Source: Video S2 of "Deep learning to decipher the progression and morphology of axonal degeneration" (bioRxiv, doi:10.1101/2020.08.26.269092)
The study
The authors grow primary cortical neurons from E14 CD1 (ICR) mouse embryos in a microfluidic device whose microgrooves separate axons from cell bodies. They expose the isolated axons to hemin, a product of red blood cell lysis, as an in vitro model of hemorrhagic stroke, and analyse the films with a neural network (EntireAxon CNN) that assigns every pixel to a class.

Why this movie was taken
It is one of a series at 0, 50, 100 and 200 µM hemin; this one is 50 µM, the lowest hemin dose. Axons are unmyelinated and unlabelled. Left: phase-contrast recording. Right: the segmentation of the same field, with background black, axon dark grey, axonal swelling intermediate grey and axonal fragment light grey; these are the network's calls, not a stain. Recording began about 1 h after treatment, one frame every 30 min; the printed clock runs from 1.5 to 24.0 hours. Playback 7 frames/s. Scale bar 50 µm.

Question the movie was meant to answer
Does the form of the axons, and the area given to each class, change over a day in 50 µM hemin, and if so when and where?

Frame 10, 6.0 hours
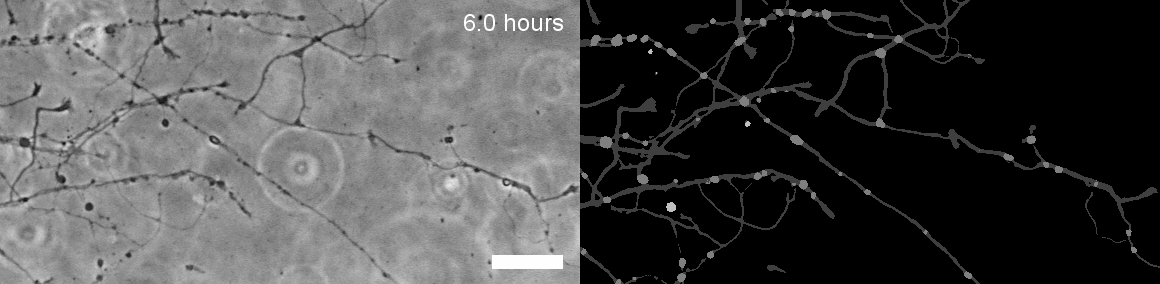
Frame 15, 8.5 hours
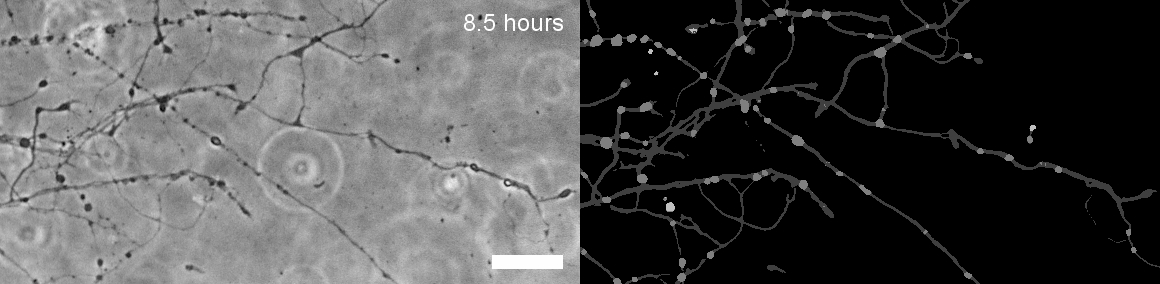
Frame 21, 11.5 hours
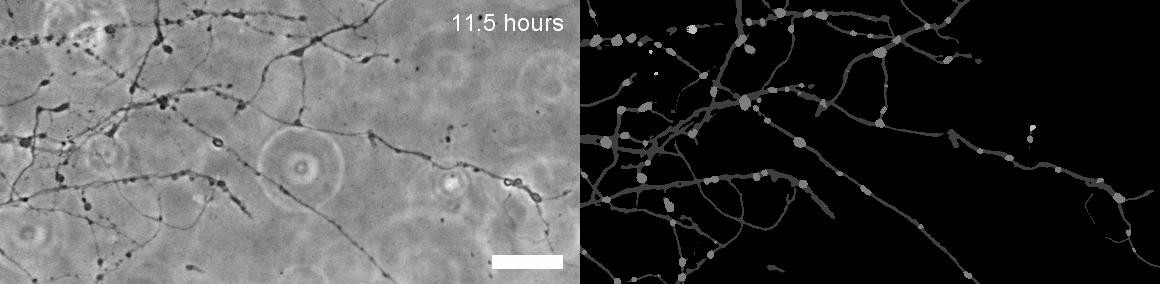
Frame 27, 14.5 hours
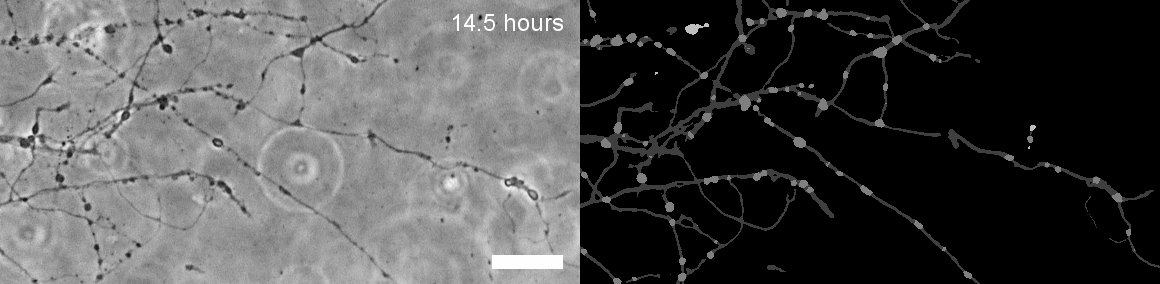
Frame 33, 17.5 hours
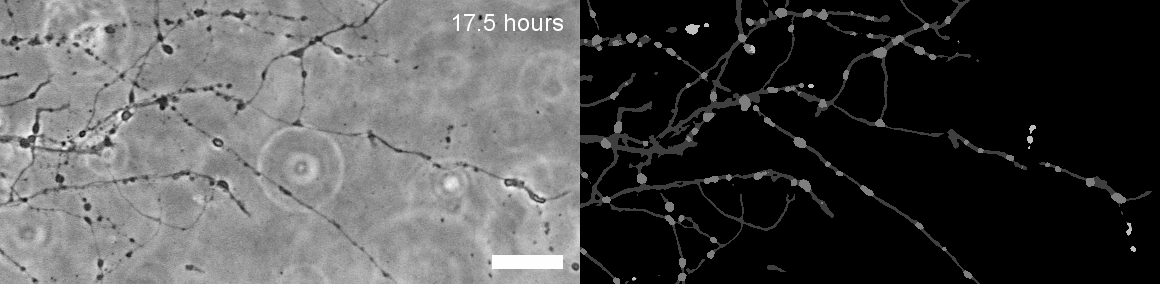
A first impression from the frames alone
A tip that rounded into a bulb later puts out fine processes again. Seen: this splayed growth cone becomes a compact bulb by 7.5 h and stays so until about 11.5 h. From 12.0 to 14.0 h the body narrows and fine projections appear, three-pronged at 14.0 h, and the tip is slender by 15.5 h. Established knowledge: bulbous endings are usually read as stalled or retracting, while filopodia need organised actin. Inference: in continuing 50 µM hemin, rounding of this tip was a reversible pause, which weakens the earlier reading of tip rounding as failure. The projections could instead be retraction fibres exposed as the bulb emptied backward.

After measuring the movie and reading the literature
Rounded axon tip briefly puts out processes again
In a low dose of hemin, one of four nerve-fibre tips that stopped and rounded or emptied sent out changing fine processes again and edged a few micrometres forward, but it made no lasting advance, and tips do the same without hemin.

What cannot be shown comes first. The film is unlabelled and has one frame per half hour, so actin, microtubules and the extension of a process cannot be tested. The test for lasting re-growth came out against: the tip's leading edge gained nothing that held before 21 h. Of four tips scored by eye as rounding or emptying in this film, only this one re-sprouted clearly. And the event is not special to hemin.

What is seen: the tip grew in at about 4 µm/h until 7.0 h, then became a compact, stationary body for 3-4 h. It was quiet rather than bare, since a faint short process exceeded the blank threshold in every rounded frame, barely at 9.5 h. A process up and to the right strengthened from about 10 h. From 12.5 to 15.5 h one to three processes reached 11-12 µm from the body centre, switching on and off at different angles. Drift is too small to matter.

The reader's rival was retraction fibres bared as the bulb emptied backward. In this window the dark body kept its area and its peak moved forward 5.6 µm, which argues against it. But weak earlier signals lie on the same lines, and the persistent process may follow an old fibre. Active protrusion is put at 0.7; filopodia are an inference. From 16 h the swelling moved backward, 24 µm from its furthest point by 19 h. A second axon then met the tip, so later thickening cannot be assigned. "Reversible pause" is fair for shape and unproven for growth.

Controls: in vehicle, a blunt tip put out and withdrew a process between 2.0 and 4.0 h before growing on from 5.5 h, by the same detector. A second vehicle tip re-splayed by eye but the detector did not find it. At 100 µM the one cone followed had no forward process in 16 sampled frames from 8.5 h; two tips at 200 µM did not recover. These counts are too small for a dose claim.

The source paper does not report it. Fig. 4A shows the field without comment; Figs 4B, 5, 7 and 8 give areas and patterns, and Fig. 6 and S2 show other things. No wash-out is described in the passages read. The principle is in print: transient collapse with new filopodia (PMC3705140), and collapse that is not a point of no return when NGF is restored (PMC5812996). What is left is one cortical tip doing so in hemin without a described rescue: a new case of a known kind.

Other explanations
1) Retraction fibres exposed as the bulb emptied backward: 0.15 for the 12-15.5 h processes. For: the -49° line starts near a faint spot ahead of the bulb and persists; weak signals on the other lines existed earlier (up to 13 and 17, above null 9.4). Against: body moves forward with unchanged area in that window; -80° and 0° lines switch on and off. Emptying happens only after about 16 h.
2) Never a true collapse, an ordinary pause with weak processes throughout: about 0.4, overlapping the main reading. For: a process is detectable in every rounded frame and vehicle tips pause alike.
3) A thin neurite or debris passing the tip: 0.08; the spokes meet at the body, but single frames cannot exclude it.
4) Noise, focus or drift: 0.02.
5) Thickening at 20.5-24 h due to the second axon growing along the first: about 0.6, for that phase only.

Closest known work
PMC3705140 (opened, passages), nearest: LifeAct/microtubule films of NG108-15 cells; 11 of 25 collapses transient, three shown partly recovering with new filopodia and a small lamellipodium; regrowth along retraction fibres is noted. Same: collapse, then new filopodia with only partial recovery. Differs: minutes, cell line, no hemin.
PMC5812996 (opened, passages): growth-cone collapse in degenerating DRG axons is reversible up to 6 h if NGF is returned and is not a point of no return. Differs: insult removed.
PMC8471249 (opened, passages): H2O2 turns cortical growth cones into retraction bulbs. Differs: no single-tip recovery reported in the passages read.
PMC8534012 (opened, passages): published version of the source paper.
Left as new: one cortical tip in hemin, with no wash-out described, protruding again after about 3-4 h.
Seen only as search results: PMC4870373, PMC5417565, PMC2278142.

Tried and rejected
First angular detectors reported almost no spokes at this tip: control patches overlapped axons or the moving tip. Replaced by 20 automatically chosen blank patches. The change was made after seeing spokes by eye, so the detector is not blind. The body mask in a check merges with the shaft in frames 8, 30, 33, 36, 37 and many from 39 on; unused for shape. A -105° line at 15.5 h was not above noise. The detector missed the second vehicle tip's splaying, so a zero from it is weak for broad, thick cones. In the 100 µM cone it found forward-facing (-60° to 60°) spokes at 5.5-7.5 h (frames 9, 11, 13) and at 4.5 h, none in the 16 sampled frames from 8.5 to 23.5 h; the remaining peaks at 66-132° lie towards neighbouring axons. Rejected: loss of body mass while processes appeared; hemin-specific recovery.

